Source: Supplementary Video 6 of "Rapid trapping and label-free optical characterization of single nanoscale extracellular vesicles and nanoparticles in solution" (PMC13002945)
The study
The authors build a chip, a thin (15 nm) gold film patterned with micron-scale holes under a fluid channel. An a.c. voltage across it drives fluid flows meant to hold nanoparticles in solution, where they are imaged without labels. Polystyrene beads, extracellular vesicles and supermeres are tested.

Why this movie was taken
It is the test with purified supermeres, small non-vesicular extracellular nanoparticles; no cells are filmed. A 520 nm laser passes through the film, and light scattered by a particle interferes with the transmitted light. There is no fluorescence. Frames were background-subtracted; the paper describes dividing each frame by the video average, so grey shows departure from that average. Single panel. The four large circles match the chip's holes (15 µm diameter, 18 µm period), with gold between them. The a.c. field is used to trap and is turned off to release; switching times, voltage for this sample, frame interval and scale bar are not given. Many frames are repeats.

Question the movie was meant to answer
Can single supermeres be seen without labels on this chip, and how does any visible signal behave over time?

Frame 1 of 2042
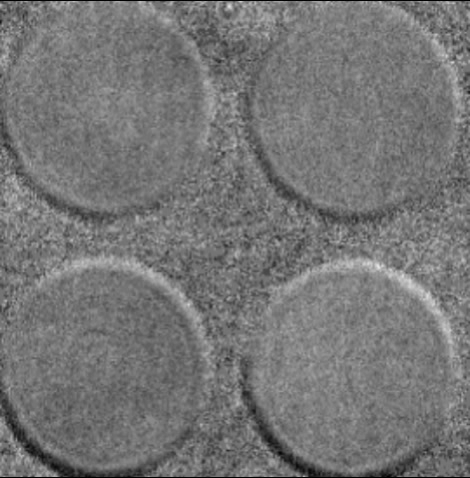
The system is a suspension of purified supermeres in fluid over a perforated gold film. Supermeres are known from other work as secreted assemblies of protein and RNA, a few tens of nanometres across or less and without a membrane. With no vesicle shell or lumen and very little volume, each scatters weakly, so detection relies on its scattered light interfering with the transmitted laser. Free particles this small should diffuse across a 15 µm hole in roughly seconds. In a related gold-hole chip, opposing a.c. electro-osmotic flows meet in a stagnation zone that holds single particles (PMC10412615), so the gold midway between four holes is the likely trap here.

One scatterer already stands out: a compact light spot with a darker ring lies over the gold between the two upper holes, at the edge of the field. It is about 2 µm from where the midpoint of that group of four holes should be, so it may be a supermere near a trap, although one frame cannot show that it is held. The holes themselves contain only fine grain, a vague lighter patch and a faint arc. The paired light and dark rims fit a small chip shift relative to the video average rather than particles collecting at the edges. The frame alone does not reveal the field state.

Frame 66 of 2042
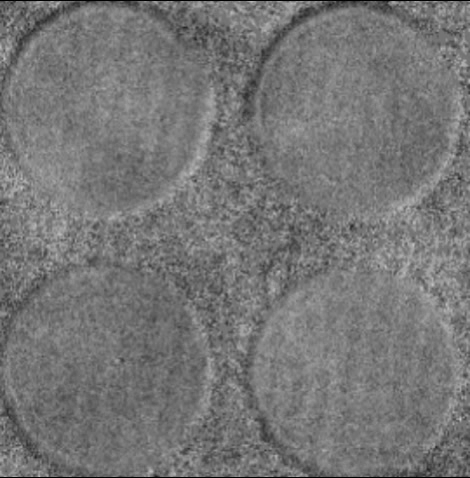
Small scatterers now linger over the gold between holes, where opposing flows should meet, rather than inside the holes. The ringed light spot between the two upper holes stays within about half a micrometre for the first twenty frames, then disappears. Because it sits at the edge of the field, it may simply have moved out of view toward the midpoint of its own four holes.

A second, fainter light spot surfaces later near the midpoint of the four visible holes, in two views and within about 1.5 µm of that point. It barely exceeds the coarse grain of the gold, so it is a candidate supermere rather than a certain one, but light contrast at a second such site suggests parallel holding.

Inside the holes no compact spot gathers. The tiny light-dark pair near the centre of the lower-left hole stays put and is more likely a fixed mark than a particle. The hole rims swap light for dark together across the array, which supports chip movement and argues against supermeres building up at the gold edge.

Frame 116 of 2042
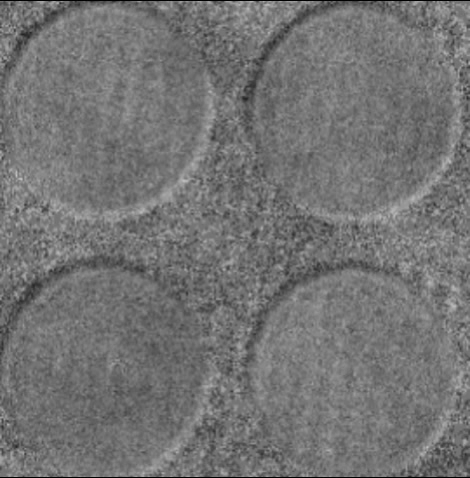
A candidate supermere keeps returning to the gold at the midpoint of the four holes: a faint light spot appears there several times, never more than about 1.7 µm from the midpoint and always light, while the rims change strength and direction. A mark fixed to the chip would not shift by a micrometre between views, and a free particle this small would be expected to spread away. Loose holding where the flows from neighbouring holes oppose each other fits best, though each sighting is weak.

The brighter scatterer between the two upper holes also returns briefly at the edge of the field, then goes again. That suggests it has been hovering just out of view near the neighbouring trap.

The faint incomplete ring near the centre of the lower-left hole stays at one place. A fixed blemish that dims the light, and so makes the relative noise larger there, would explain both its recurrence and its changing look; nothing shows it moving as a suspended particle should.

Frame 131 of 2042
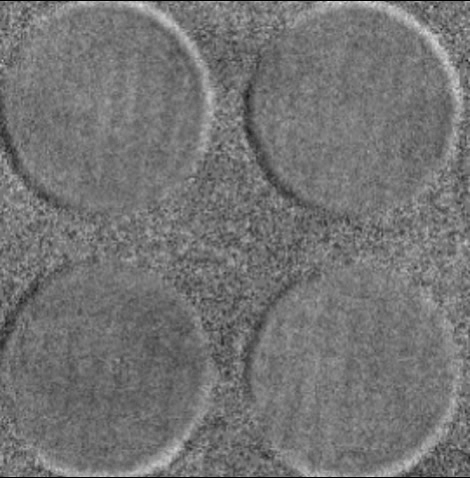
The candidate supermere at the midpoint of the four holes does not rise clearly above the grain in this short interval. The gold transmits little laser light, so the relative noise over the trap is coarse and so weak a scatterer shows only intermittently; this gap does not show that it has left. No compact spot gathers inside any hole.

The ring near the centre of the lower-left hole fades into the grain, and a tiny spot then returns at essentially the same place. A supermere held only by flow should wander between sightings, and none is resolved, so a fixed, noisy mark on the chip or optics remains the better reading.

The rims change abruptly late in the interval, with the bright side toward the top in the upper holes but toward the bottom in the lower pair. One rigid chip shift is therefore too simple; vibration during row-by-row camera readout or a slight focus change may contribute. Neither requires a change in the trapping field.

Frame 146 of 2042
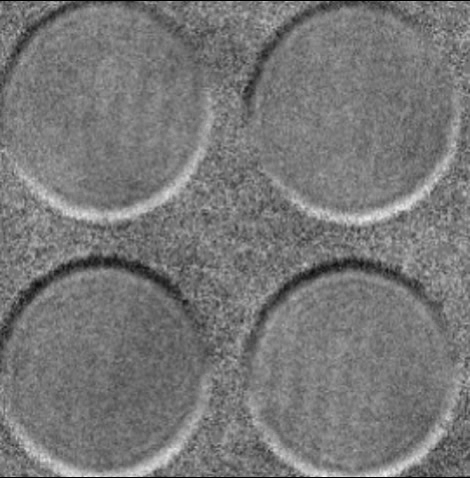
The supermere suspension shows no clear change over these few frames. The candidate at the midpoint of the four holes stays within the coarse grain of the gold, so neither continued holding nor loss can be read from this interval alone, and no compact spot is gained or carried across any hole.

The tiny spot near the centre of the lower-left hole fades and is not recovered by the end, even though the rims are then at their strongest. Random noise at a dim, fixed blemish would come and go like this without following the size of the chip displacement, so it needs no suspended particle.

The rims reverse, nearly fade, then return strongly within a few frames on all four holes together, which is vibration rather than supermere transport. A faint rounded patch, a few micrometres wide, is hinted at in the upper-left hole. A defocused nanoparticle can spread into a broad ring, but uneven interference remains likelier without sustained movement.

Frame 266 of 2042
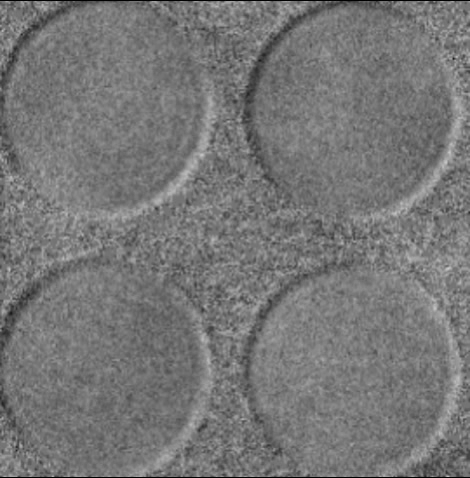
A candidate supermere is again seen over the gold at the midpoint of the four holes, where the flows from all four should cancel. A light spot returns there in at least seven views, each within about 1.1 µm of the midpoint, shifting from view to view. Its position changes rule out a fixed film defect, and repeated return to one small area over some hundred frames favours a restoring flow over free diffusion. Its contrast stays light, so its height above the gold is probably steady too, since height sets the phase between scattered and transmitted light.

Inside the holes nothing comparable appears: the mark near the centre of the lower-left hole is not recovered, and a faint curved feature in the upper-right hole occurs only once. This is what a trap lying between holes predicts.

The broad light and dark shading in the upper-left hole comes and goes without shrinking to a point, as fluctuating interference would. The rims settle into modest contrast, so the chip is probably steadier, and the spot over the gold is not explained by vibration.

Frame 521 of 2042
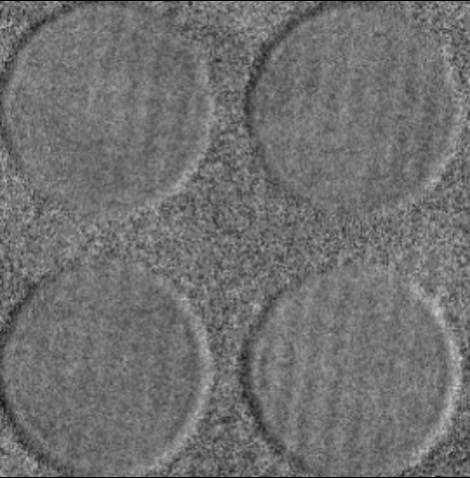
A small scatterer, possibly one supermere, remains held over the gold at the midpoint of the four holes. It appears as a light spot again and again, strays up to about 1.7 µm and comes back, so its spread stays near 1 µm instead of growing as free diffusion would demand. In the related gold-hole tweezers, opposing a.c. electro-osmotic flows produce such a stagnation zone (PMC10412615). The spot stays light while the rims reverse, so it does not follow the chip's vibration. It is lost in the gold's grain in many views, as expected for so weak a scatterer.

Inside the holes, a faint blurred spot low in the upper-right one is not kept, and the point near the centre of the lower-left one barely exceeds its own noisy background.

Near-parallel stripes, one to two micrometres apart, emerge gradually, clearest in the lower-right hole and the upper pair. Diffusing supermeres would not line up this way, so these are probably laser interference fringes drifting from their video average, which makes weak scatterers inside the holes harder to recognise.

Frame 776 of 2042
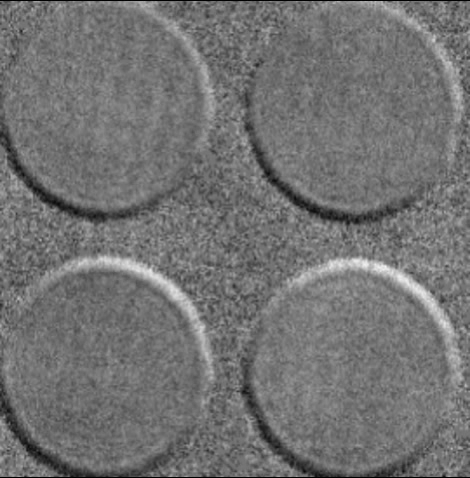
The scatterer over the gold at the midpoint of the four holes gives its clearest views yet, then begins to leave. A compact light spot stands well above the grain there in a run of views partway through the interval, within about a micrometre of the midpoint, as a particle held in the stagnation zone should. Later it is found about 2 to 2.6 µm away, mostly toward the gap between the two left-hand holes, still light. That exceeds its earlier usual wandering, so the hold has probably weakened or ended, although the frames do not report the field.

The stripes thin out and are largely gone partway through, leaving flatter hole interiors, yet no compact spot gathers in any hole; the trap lies over the gold. A faint curved band in the upper-left hole follows the rim and is probably edge diffraction. The rims end reversed and strong on all four holes, again vibration.

Interferometric signal falls roughly with particle volume, so a supermere about a third as wide as a 100 nm vesicle would give only a few per cent of its contrast. The visible particle may therefore be a large supermere or a small aggregate.

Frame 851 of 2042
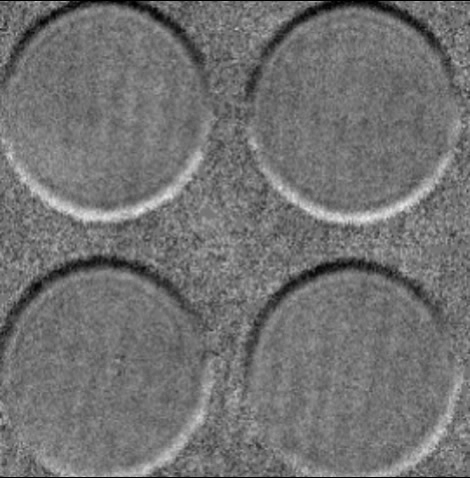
The scatterer that had been held over the gold at the midpoint of the four holes now appears released. Early in the interval it is still a light spot, but about 2 µm or more off the midpoint; no convincing light spot follows, and a dark spot appears nearby instead, about 1.7 µm from the midpoint toward the left. In the study's vesicle test, vesicles held at the same kind of site are light and steady, three lose that state within about twenty frames of each other, and freed ones are often dark and wander. The same change here fits field-off release, with the particle moving to a different height so that its scattered light shifts phase. The switching time is not shown, so chance escape remains possible.

The light-dark mark near the centre of the lower-left hole stands slightly above the grain as the rims surge, but it stays in place and does not behave like the moving particle. The stripes return gradually, mainly in the upper-left and lower-right holes, even while the rims are weak, so fringe drift is largely separate from the vibration.

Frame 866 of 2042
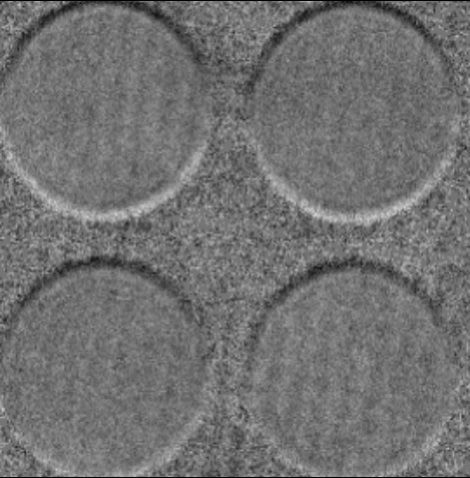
The freed scatterer is not clearly seen in this short interval: neither a light nor a dark spot stands out from the coarse grain of the gold near the midpoint of the four holes. It may be at a height where its interference contrast is weak, or simply hidden, so its absence says nothing about where it went. No new particle takes its place at the midpoint, as would be expected if the trap is off.

No compact spot builds up inside a hole. The light-dark mark near the centre of the lower-left hole sinks into the grain almost at once while that hole's rim is still strongly displaced, which fits flickering noise at a fixed blemish better than a particle. A tiny dark fleck high in the same hole has no traceable history.

The rims nearly vanish and return in the same orientation, as vibration would produce, while the fringes in the upper-left and lower-right holes persist.

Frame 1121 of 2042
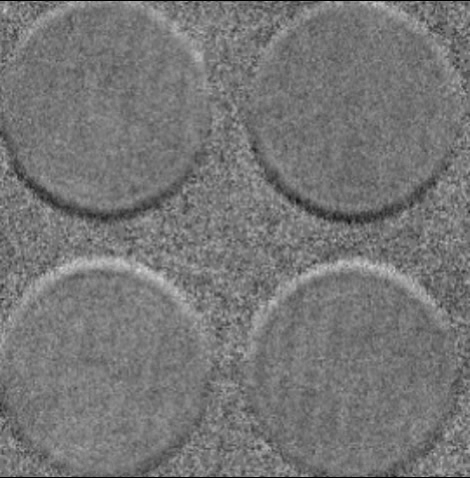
The freed scatterer wanders widely over the gold, now as a dark spot. It reappears left of the midpoint of the four holes, crosses some 7 µm to the rim of the lower-right hole within about a hundred frames, lingers there for roughly twenty-five frames, and then returns over the gold to within about 1 µm of the midpoint, where it shows as a distinct dark spot. While held, it had stayed within a micrometre or two and light. Its spread now grows with time as diffusion would make it, so this looks like one particle no longer confined, and the late return to the midpoint is probably a chance passage.

The dark contrast suggests a changed height above the gold rather than a changed particle. Its pause at the rim could reflect brief contact with the gold edge, but it leaves again, so it was not stuck.

Inside the holes the fringes fade over the middle of the interval and then return faintly in the lower-right one, while the rims keep reversing, consistent with slow optical drift plus vibration.

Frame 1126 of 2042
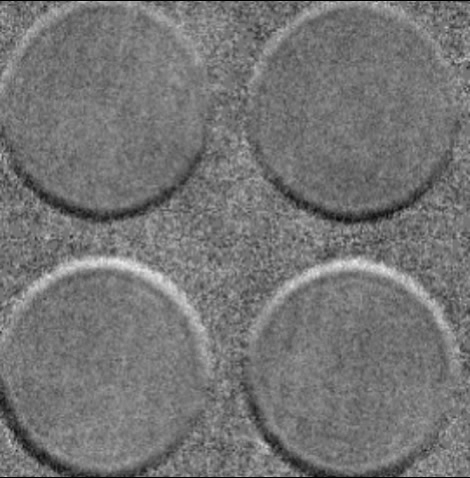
The freed scatterer is out of sight over these few frames: the dark spot that had just passed near the midpoint of the four holes is not seen, and no hole gains a compact spot. The interval is too short to tell whether it moved away or only passed through a height where it gives little contrast. Nothing suggests that it has been recaptured.

The faint light streak near the centre of the lower-left hole is no stronger than the grain at that fixed, noisy site. The rims strengthen in an unchanged orientation on all four holes, light above and dark below, as a slightly larger chip displacement would produce. Supermeres gathering at the gold edge would not give opposite contrast on opposite sides of every hole. A small light fleck on the gold beside the lower-right hole's rim appears as that rim strengthens, so it is more likely an edge irregularity or coarse noise than a particle. The field state cannot be read directly.

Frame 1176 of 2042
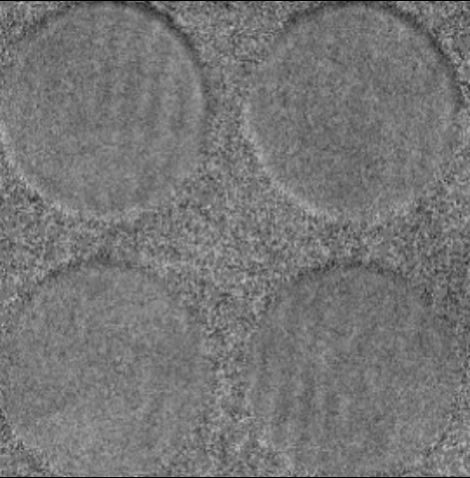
The freed scatterer is probably still drifting over the gold as a dark spot. It shows faintly close to the midpoint of the four holes and then, near the end, almost 2 µm from it toward the gap between the two left-hand holes. It is seen only in some views, so its path is not continuous, but the dark contrast matches its earlier appearance. It moves away from the midpoint rather than settling there, which argues against renewed trapping.

The tiny light mark with dark grain beside it near the centre of the lower-left hole again returns to exactly the same place, with that hole's rim weak. A fixed blemish with extra noise explains this better than a suspended supermere, which should wander as the particle over the gold does.

The rims reverse, weaken, recover and reverse again, whereas the fringes build gradually in the upper-left and lower-right holes. This again separates vibration from slow optical drift.

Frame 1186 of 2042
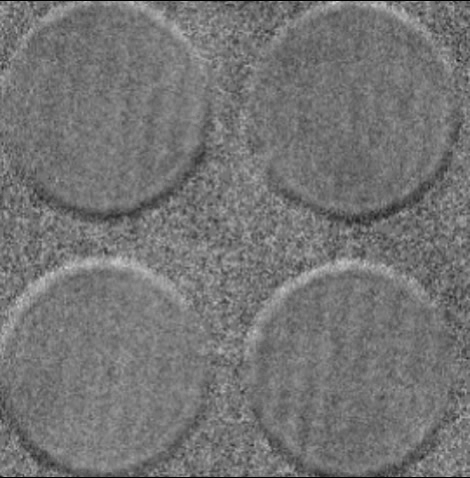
The freed scatterer is not resolved in these few frames: no dark or light spot stands out clearly on the gold, and none gathers in a hole. The interval is short, and a diffusing particle can pass through heights where it gives almost no contrast, so this is no evidence that it has gone.

Near the centre of the lower-left hole the tiny light mark gives way to a faint dark one at nearly the same place. The rims reverse over the same interval, from dark above to light above on all four holes, so a speck exposed by chip displacement would change this way; so would frame-to-frame noise at a dim, fixed blemish. Either needs no supermere, and the mark has not wandered as a suspended particle would.

Fringes persist in the lower-right hole, and the field state is not reported by the frames.

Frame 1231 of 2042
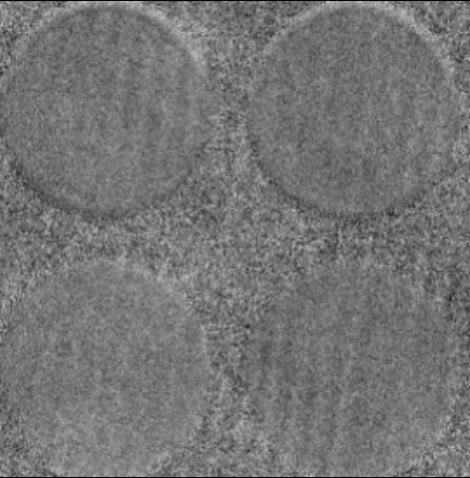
The freed scatterer shows at most once here: a single tiny light point late in the interval lies over the gold near 2.7 µm from the midpoint of the four holes, toward the gap between the two left-hand holes. It is in the area where the dark spot was last heading, and a change of height could have turned it light again, but one faint view does not establish that. No particle returns to the midpoint, so nothing suggests recapture.

Inside the holes no compact spot gathers, although the chip is near its average position for much of the interval. Nothing rises above the grain near the centre of the lower-left hole even when the rims flip strongly, so that site's flicker is probably noise at a fixed blemish rather than a particle or a simple displaced speck. A small dark patch in the left part of that hole has no traceable history.

By the end the rims are clearer on the upper holes than on the lower pair, which fits vibration during row-by-row readout. Fringes persist, mainly in the lower-right hole.

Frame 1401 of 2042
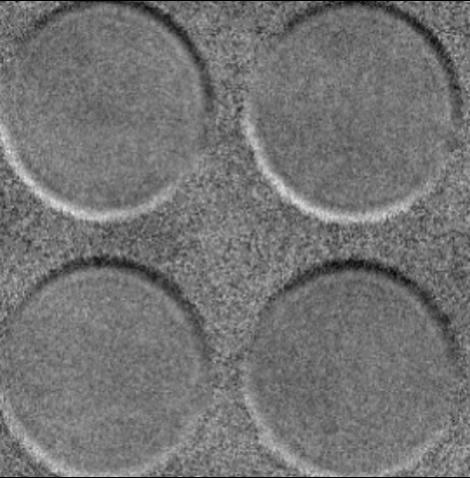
The freed scatterer has probably moved onto the gold between the two left-hand holes. A dark spot, once with a light ring, appears there in several views, about 4.5 to 5 µm from the midpoint where the earlier particle was held. It shifts by about a micrometre between views while staying over the gold, and it appears at both weak and strong rim displacements, so it is not a mark uncovered by vibration. The midpoint itself stays empty. Continued movement away, with no return, is what diffusion after release would give, although gaps between sightings mean that identity with the earlier particle is likely rather than certain.

The holes contain no comparable spot. A vague dark patch near the middle of the upper-left hole is too broad and short-lived to identify, and the site near the centre of the lower-left hole stays within the grain.

The fringes stay visible for much of the interval and then fade. The rims reverse several times and finish very strong, dark above and light below on all four holes, so vibration remains the likely cause.

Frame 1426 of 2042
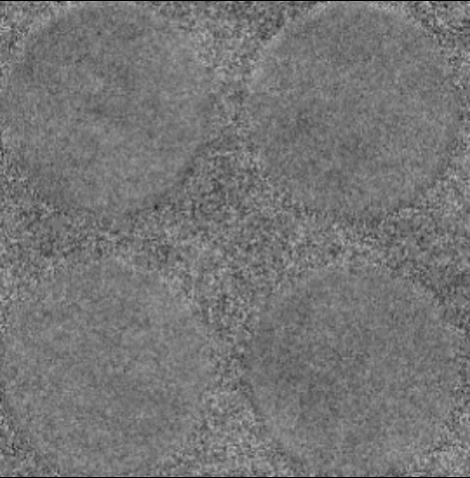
The freed scatterer is not followed reliably in this short interval, even though the chip passes close to its average position. The strong rims collapse within a few frames, reverse to light above and dark below, and nearly vanish on all four holes by the end, yet no spot stands out on the gold between the two left-hand holes where it was last seen, and the midpoint of the four holes stays empty. The particle may be at a height of low contrast, or blurred by Brownian motion during each exposure.

A tiny dark fleck on the upper-left hole's lower rim appears only at the end. It lies about 4 µm from the particle's last sightings, so it could be the same scatterer, but coarse noise from the gold would look alike in a single view.

The upper-left hole ends with faint mottling a few micrometres across, and the right-hand holes with vague darker patches. These are too diffuse for in-focus supermeres and more likely residual interference.

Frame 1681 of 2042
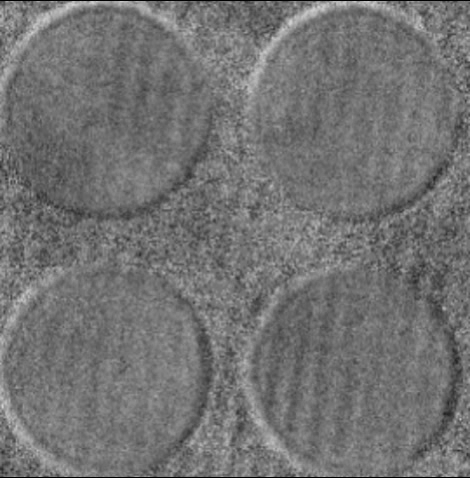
The wandering scatterer now crosses from the gold into the upper-left hole. It shows first as a faint light spot, then as a dark one, on the gold between the two left-hand holes; it then moves some 5 µm in about seventy frames to the lower rim of the upper-left hole, where it is a distinct dark spot. By the end a small ring is just visible inside that rim. This is free transport past the gold edge, more than 6 µm from the midpoint where a particle had earlier been held, so nothing is confining it there now.

The turn from light to dark, and then to a ring, fits a suspended particle changing height, because the phase between scattered and transmitted light changes with it. It is seen in repeated views but not in every one, so identity with the earlier particle is probable.

The small mark near the centre of the lower-left hole has not moved and is not part of this path. Fringes build first in the lower-right hole, then in the upper pair and even over the gold between the lower holes, as laser interference would.

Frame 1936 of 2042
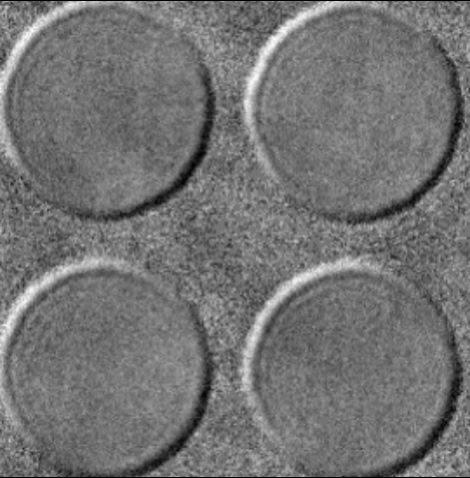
The suspended scatterer that crossed the gold now roams inside the upper-left hole, where the brighter transmitted light makes it plain. It enters as a small ring beside the lower rim on the side facing the midpoint of the four holes, becomes a sharp dark spot with a lighter surround, and is followed through many views. It hovers for a while a few micrometres from the rim, turns into a light spot or ring as it moves on, and later turns dark again before fading at the end. In all it ends nearly 5 µm from where it entered and closer to the hole's centre.

The alternation between dark and light does not follow the rims and fits changes in height, so it is moving in three dimensions. It wanders rather than returning to one point, and it lies far from the gold midpoint, so this is better read as diffusion or drifting flow after release than as trapping. Fading fits loss of contrast with height. It may be one supermere, probably the particle held earlier, but an aggregate or larger contaminant would scatter more readily.

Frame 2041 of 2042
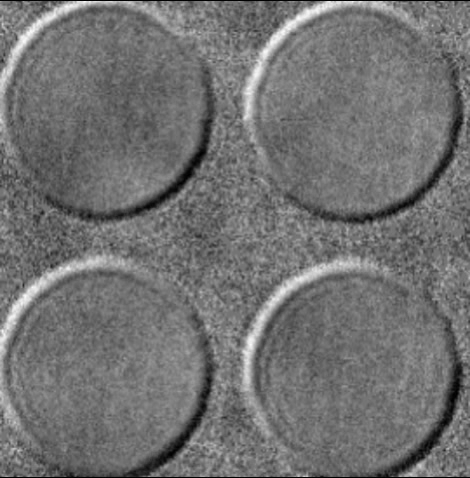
The scatterer in the upper-left hole has not gone: after fading it reappears within about twenty-five frames as a faint light spot, and later as a small ring, in the lower part of the same hole. It lies about 2 µm from its last position, and further faint views follow almost to the end of the movie. A light spot in place of a dark one fits the same particle at a different height, with its interference phase changed. It continues to wander inside the hole and does not return to the gold at the midpoint of the four holes, so it is not recaptured.

This is the expected behaviour of a freed particle still within the view but moving in and out of good contrast; earlier disappearances need not have meant departure.

The rims vary mainly in strength, usually light at the upper left and dark at the lower right, so slow chip drift adds to the vibration. The upper-left hole's broad shading strengthens alongside. The views do not identify the scatterer as a single supermere or show when the field was switched.

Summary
Supermeres are secreted, membraneless protein-RNA particles, a few tens of nanometres across or less. They scatter so weakly that this chip must detect them by interference with transmitted laser light, and Brownian motion carries them away unless field-driven flow, probably a.c. electro-osmosis, holds them.

Only frame numbers give the timing. From the start to about frame 700 a faint light spot keeps returning to the gold at the midpoint of the four holes, with a spread near 1 µm. A brighter light spot sits near the neighbouring midpoint at frames 1 to 21 and again near 89, at the edge of the view. Between about frames 700 and 825 the central spot moves 2 µm or more off the midpoint and turns from light to dark. A dark spot then wanders: to the rim of the lower-right hole near frame 1020, back past the midpoint near 1109, over the gold between the left-hand holes near 1345, and into the upper-left hole by 1690. There it alternates between dark and light and is still faintly visible near the end. It is probably one particle throughout, though some gaps are long.

Reversing rims came from vibration and slow chip drift, and the stripes probably from laser interference. The recurring mark in the lower-left hole is a fixed, noisier spot, not a supermere.

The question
Yes, with limits. A small label-free scatterer can be seen, confined at first and wandering later. While confined, its spread levels off; afterwards it keeps growing. In the study's vesicle movie, light spots held at the same kind of midpoint are lost at three sites within about twenty frames and freed particles wander, often dark, so the change here fits field-off release. The switching time is not shown, and only one supermere candidate is followed through the change. Nothing in the frames proves that it is a single supermere rather than an aggregate or contaminant.

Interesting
1. The trap lies over the gold, not in the holes. In related gold-hole tweezers, opposing electro-osmotic flows make a stagnation zone that holds single particles (PMC10412615). The supermere candidate is therefore held where the thin gold dims the light and noise is worst. I am fairly confident of this site. Mapping positions over many holes with repeated field switching would test it.

2. The particle is light while held and alternates between dark and light once free. Contrast probably reports height above the film, so steady light contrast may be a signature of trapping. Calibrated focus steps on a fixed bead would test this.

3. Convincing particles were few. Only the largest supermeres or aggregates may exceed the background, so visible particles could misrepresent the population. This is a guess, since low concentration would look the same. A dilution series, buffer-only control, sizing from free diffusion at a known frame rate, and RNase or protease treatment would help.

